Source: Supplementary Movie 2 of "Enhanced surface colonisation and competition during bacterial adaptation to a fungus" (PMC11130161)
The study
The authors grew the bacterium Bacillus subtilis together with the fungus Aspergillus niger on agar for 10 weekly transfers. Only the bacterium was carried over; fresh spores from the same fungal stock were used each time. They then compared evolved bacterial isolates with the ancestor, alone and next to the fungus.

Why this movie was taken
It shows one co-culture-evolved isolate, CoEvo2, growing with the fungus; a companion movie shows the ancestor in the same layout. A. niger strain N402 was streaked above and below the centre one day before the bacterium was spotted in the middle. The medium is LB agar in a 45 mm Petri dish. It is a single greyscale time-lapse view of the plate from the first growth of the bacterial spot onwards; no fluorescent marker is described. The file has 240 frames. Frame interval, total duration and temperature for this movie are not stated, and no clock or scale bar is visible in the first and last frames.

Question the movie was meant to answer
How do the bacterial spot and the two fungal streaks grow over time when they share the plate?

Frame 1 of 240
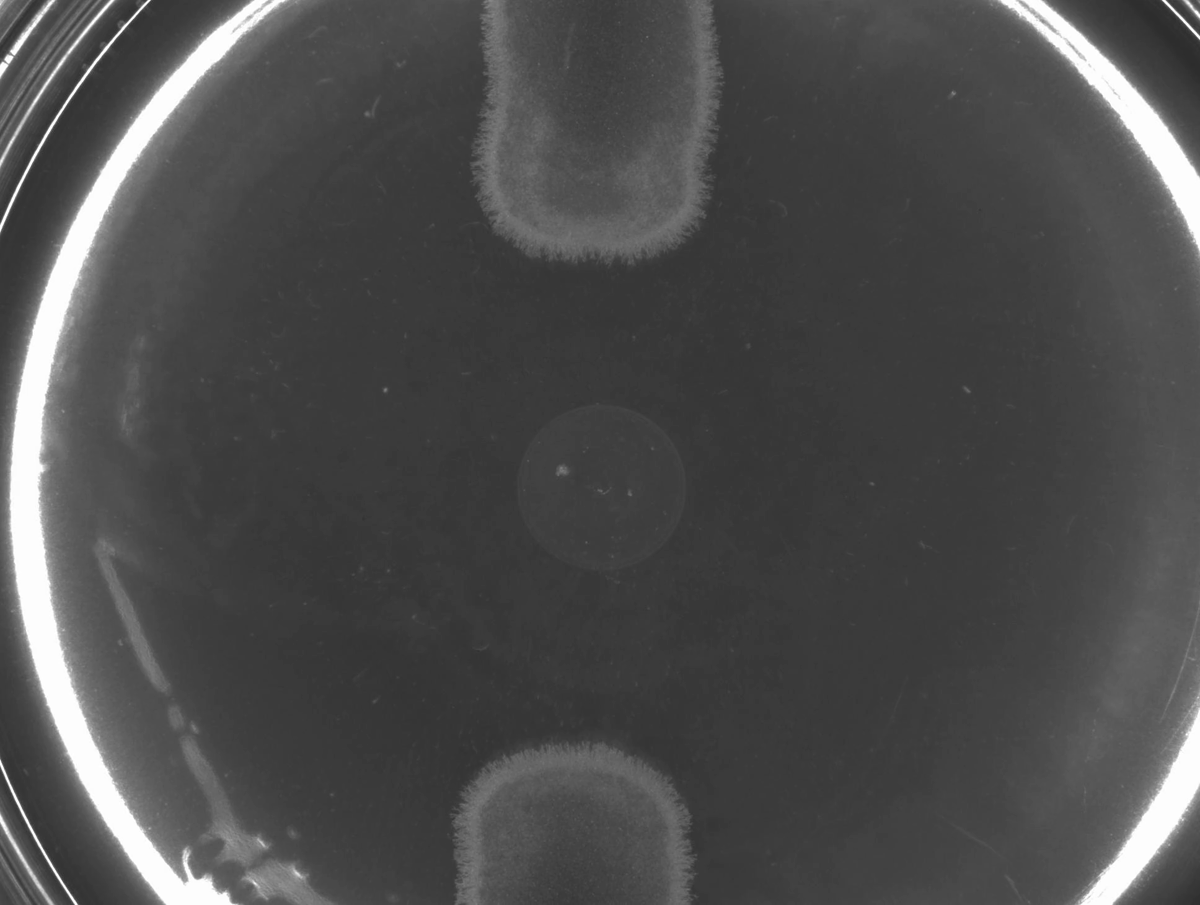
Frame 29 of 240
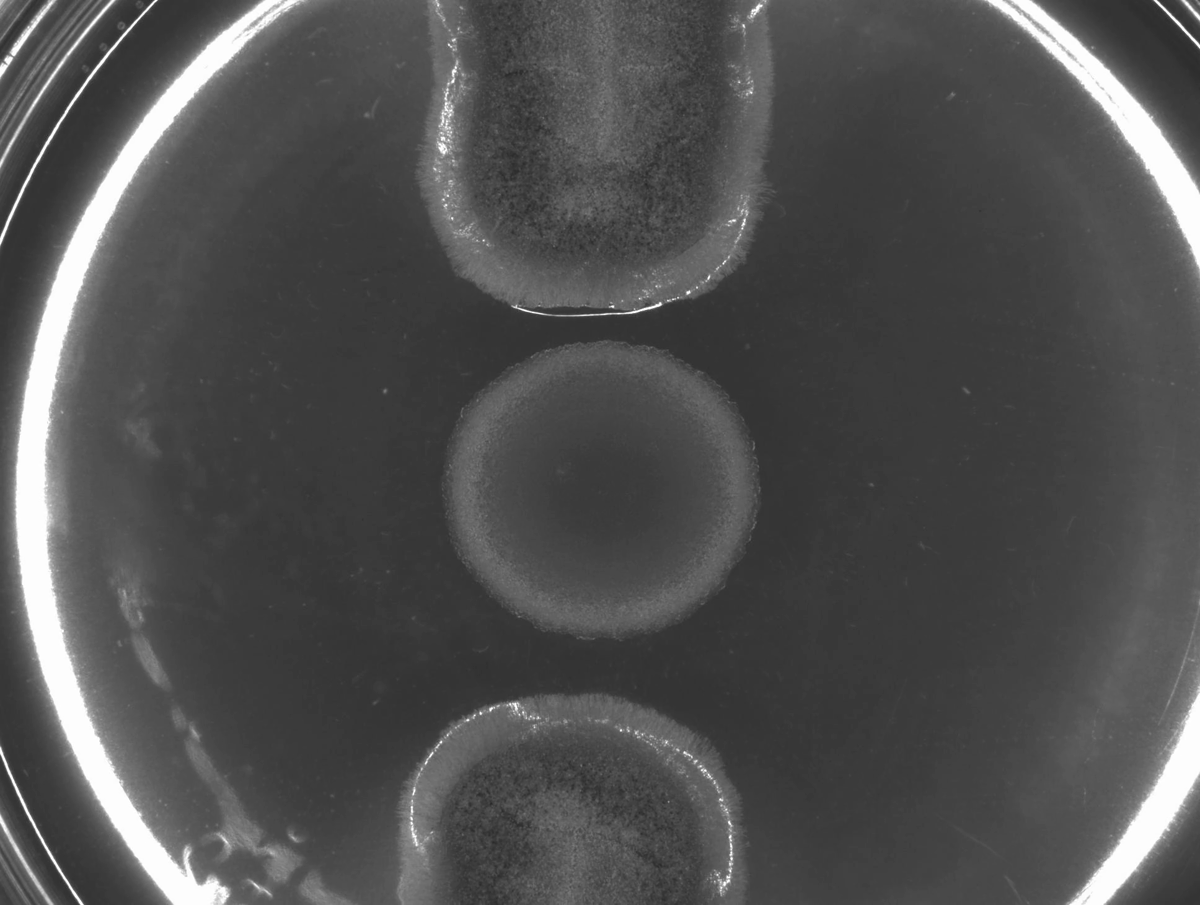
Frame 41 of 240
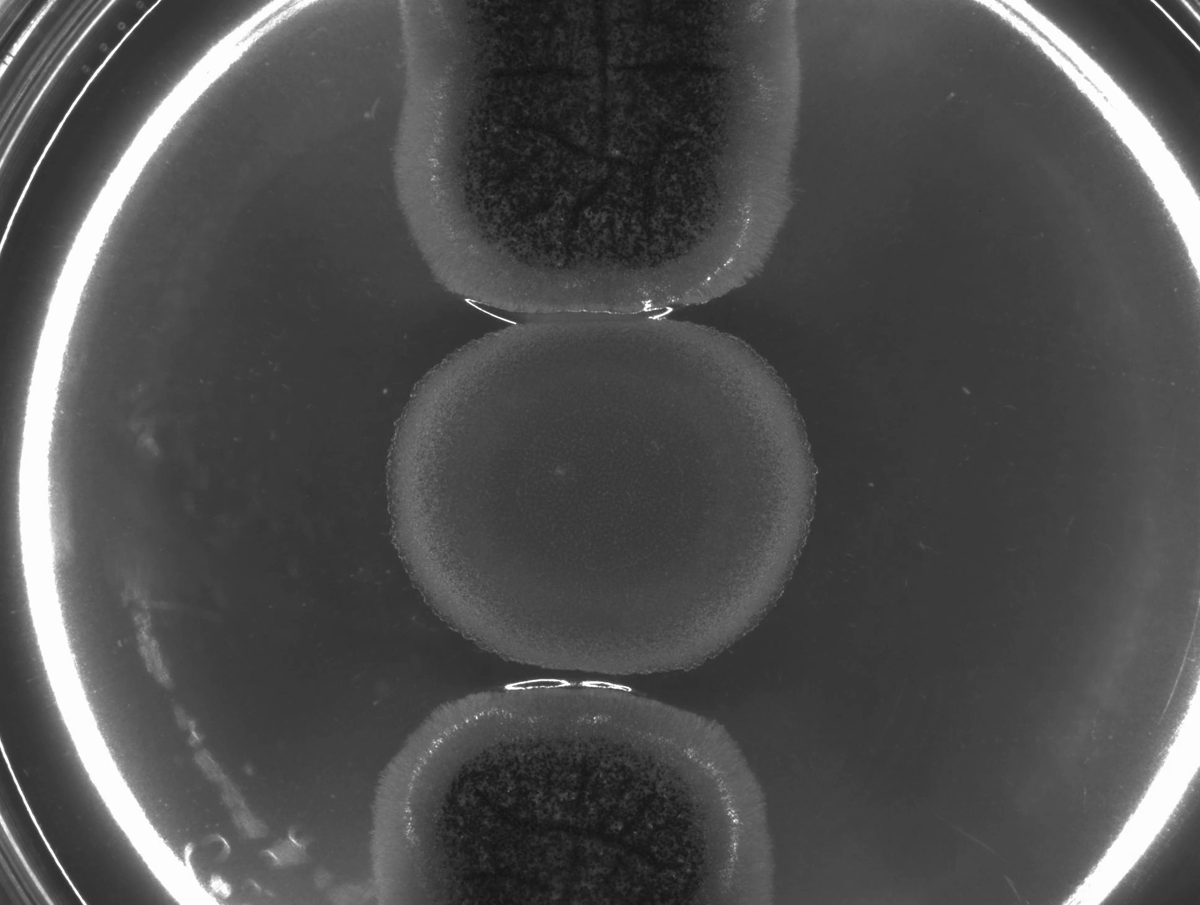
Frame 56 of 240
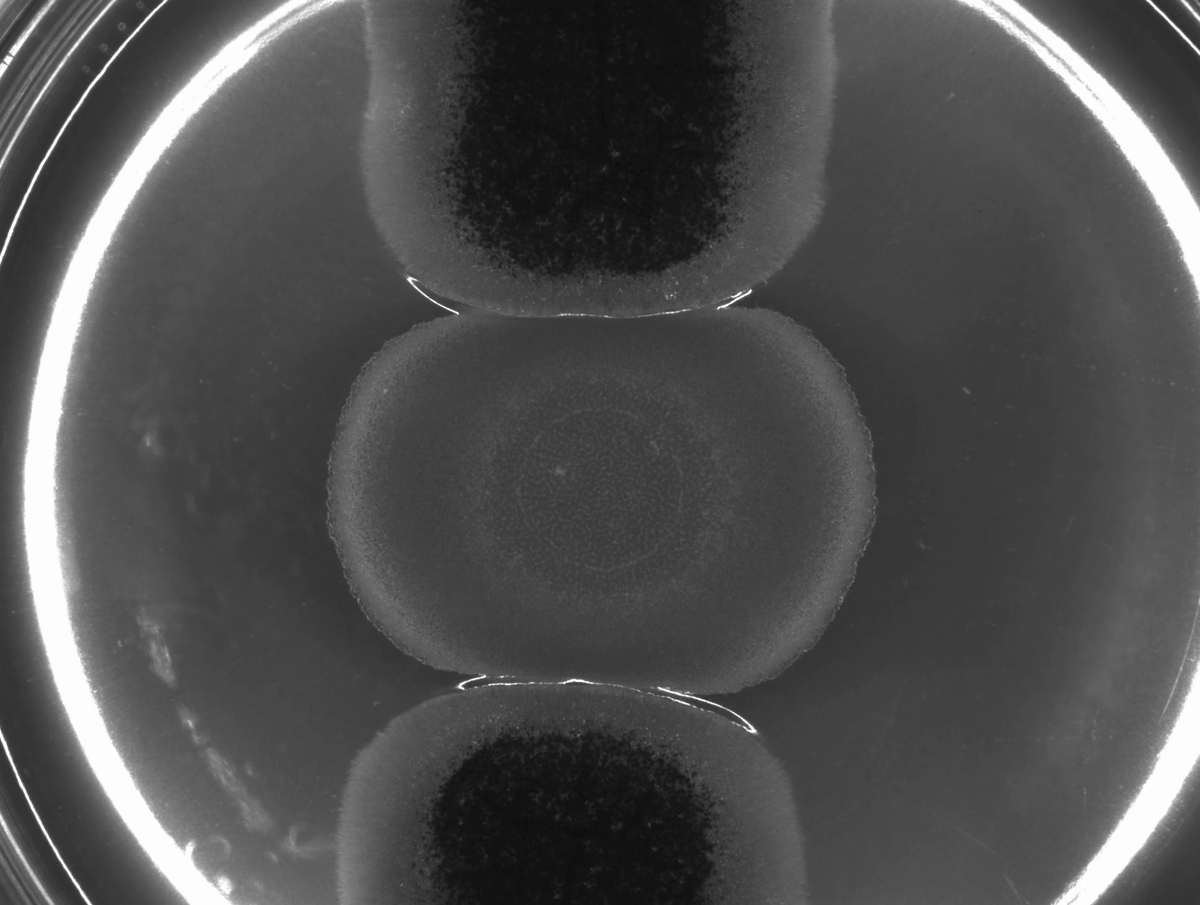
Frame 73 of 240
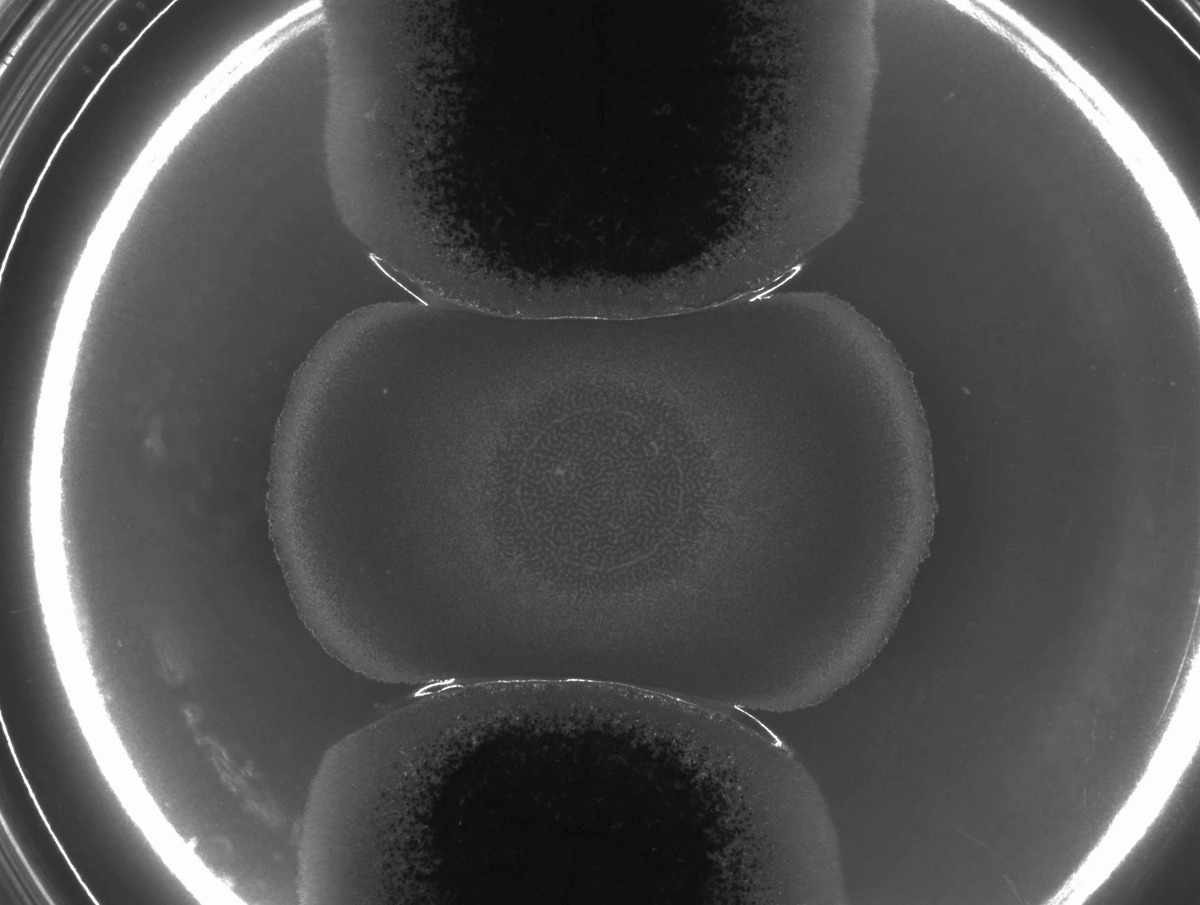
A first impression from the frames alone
The fungal margin changes character all round at about the time the bacteria switch to fast spreading. Seen: shiny liquid appears on parts of the fungal margin around frames 14-21. Between about frames 28 and 41 that bright line is left inside the mycelium, and the newer growth outside it is smoother and more translucent than the ragged early fringe. Flanks not facing the bacteria change too. In the same window (14-21) the spot loses its thin bright rim, gains a matte edge and speeds up. Known: B. subtilis surfactin spreads on agar and wets surfaces. Inference: surfactant travelling far ahead of the cells may wet aerial hyphae and alter how the whole margin grows. The fungus's own exudation at a set age is an equally simple explanation. The notes treat the film mainly as a contact feature and do not link these two switches.

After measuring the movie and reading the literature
Fungal edge wets, then smooths, probably by age
Shiny liquid gathers on the fungal edge and the edge later becomes smoother, but in a companion movie with an older fungus one of two streaks was already fully wet before the bacteria visibly grew, so the fungus's own ageing explains it better than a long-range bacterial signal, although the test that would prove this was not filmed.

Two Aspergillus niger streaks flank a Bacillus subtilis spot. The first reader saw liquid gather on the fungal margin and the margin turn smoother just as the evolved bacterium sped up, and asked whether bacterial surfactant had reached the whole fungus. The decisive test, a fungus-alone or delayed-bacterium time-lapse, was not filmed, so what follows on cause is inference.

What is seen is close to the description. In the CoEvo2 movie both streaks are dry at first, gain bright liquid from frames 12-13, peak at frames 22-28 and have overgrown it by about frame 40. Fine margin texture falls on four of four flanks by frames 28-34, though edge roughness falls clearly on only two and one flank rebounds. Sectors that were not visibly wetted smooth too. Flanks keep advancing at about 2.1 px per frame. The spot accelerates gradually, not abruptly.

The ancestor movie is an accidental comparison: its fungus darkens about 13 frames earlier but its spot shows a rim about 3 frames later. Its top streak is already at its wettest in frame 1, before that spot visibly grows, and then overgrows the liquid. Margin texture falls early on four of four flanks, and this spot never spreads fast. So neither liquid nor smoothing needs fast spreading, and on that streak liquid precedes visible bacteria.

The other ancestor streak is weaker evidence and partly opposes this reading. It shows only a trace in frame 1; most of its liquid comes at frames 9-18, after the spot's rim, at nearly the same frame as in the CoEvo2 plate. Film shifts do not match the darkening shift. Within the CoEvo2 plate one streak wets first far from the bacteria and the other first on its facing side. I therefore hold fungal exudation and ageing as the best explanation, about 75%, with early invisible surfactant and plate moisture left open.

Fungal exudation is well known, as is surfactin-aided spreading after a lag, and CoEvo2 spreads without fungus (Supplementary Fig. 2a). In the passages and all figures opened, the source paper does not mention the film. What is left as new is only the time course of an ordinary process.

A separate bead forms on facing sides before contact, four of four, cleanly distinct from the ring in the ancestor plate only. Its position suggests the bacteria matter there; its origin is untested.

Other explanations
1. Surfactant from the spot as the trigger (reader's idea), about 10%. For: CoEvo2 makes more surfactin (Fig. 3a; drop test, Supplementary Fig. 5a), the windows overlap, and the ancestor bottom streak wets after the spot rim appears. Against: ancestor top streak wet before visible spot growth, no outward order, unchanged flank speed. Invisible early surfactant is not excluded. 2. Plate moisture or condensation drawn to the hyphal edge, about 10%. For: amounts differ greatly between plates (peaks 1811 and 1586 against 631 and 253 px) and liquid appears near the dish edge first on the CoEvo2 top streak. Against: droplets appear first in a ring behind the margin. 3. Fungal signal triggering the bacteria or another cause, under 5%; CoEvo2 also spreads without fungus (Supplementary Fig. 2a). 4. Lighting or encoding artefact, under 2%. Not exclusive of the best reading: surfactant could enlarge fungal liquid already there (cannot tell; the ancestor peak may predate frame 1).

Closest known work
Nearest: PMC8467351 (opened at keyword passages), review of fungal guttation: common in fungi, depends on medium and temperature, lists A. niger, proposes exudates keep young aerial hyphae moist. Left as new: only a time-resolved description of a marginal ring that is overgrown, in 2 plates. PMC7762365 (opened): actively growing moulds guttate, some with surfactant; other species, no bacteria. PMC4616241 (opened): B. subtilis colony expansion after a lag through surfactin and water film; matches the spot's acceleration, no fungus. PMC11130161 (opened): the source. PMC9539656 (A. niger colony growth) was seen in search results only. No closer case; search covers titles and abstracts only.

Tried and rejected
My first draft said film and bacterial clocks shift oppositely for the plate; a per-streak recount supports this clearly on 1 of 2 ancestor streaks, so it was narrowed and 85% lowered to 75%. First edge tracker failed on facing sides and the ancestor; replaced by a local-rise tracker. Absolute brightness >150 missed dim ancestor film; replaced by local contrast. Spot width by fixed background failed in the ancestor; gradient width used (CoEvo2 frames 9 and 17 are misses). Threshold 20 is too permissive for onset. Texture is compared within, not between, movies: the ancestor starts at 0.10-0.14 and lighting differs. CoEvo2 bottom-left after frame 46 and ancestor right flank after 45 are contaminated by the dish wall. Frame interval could not be established.

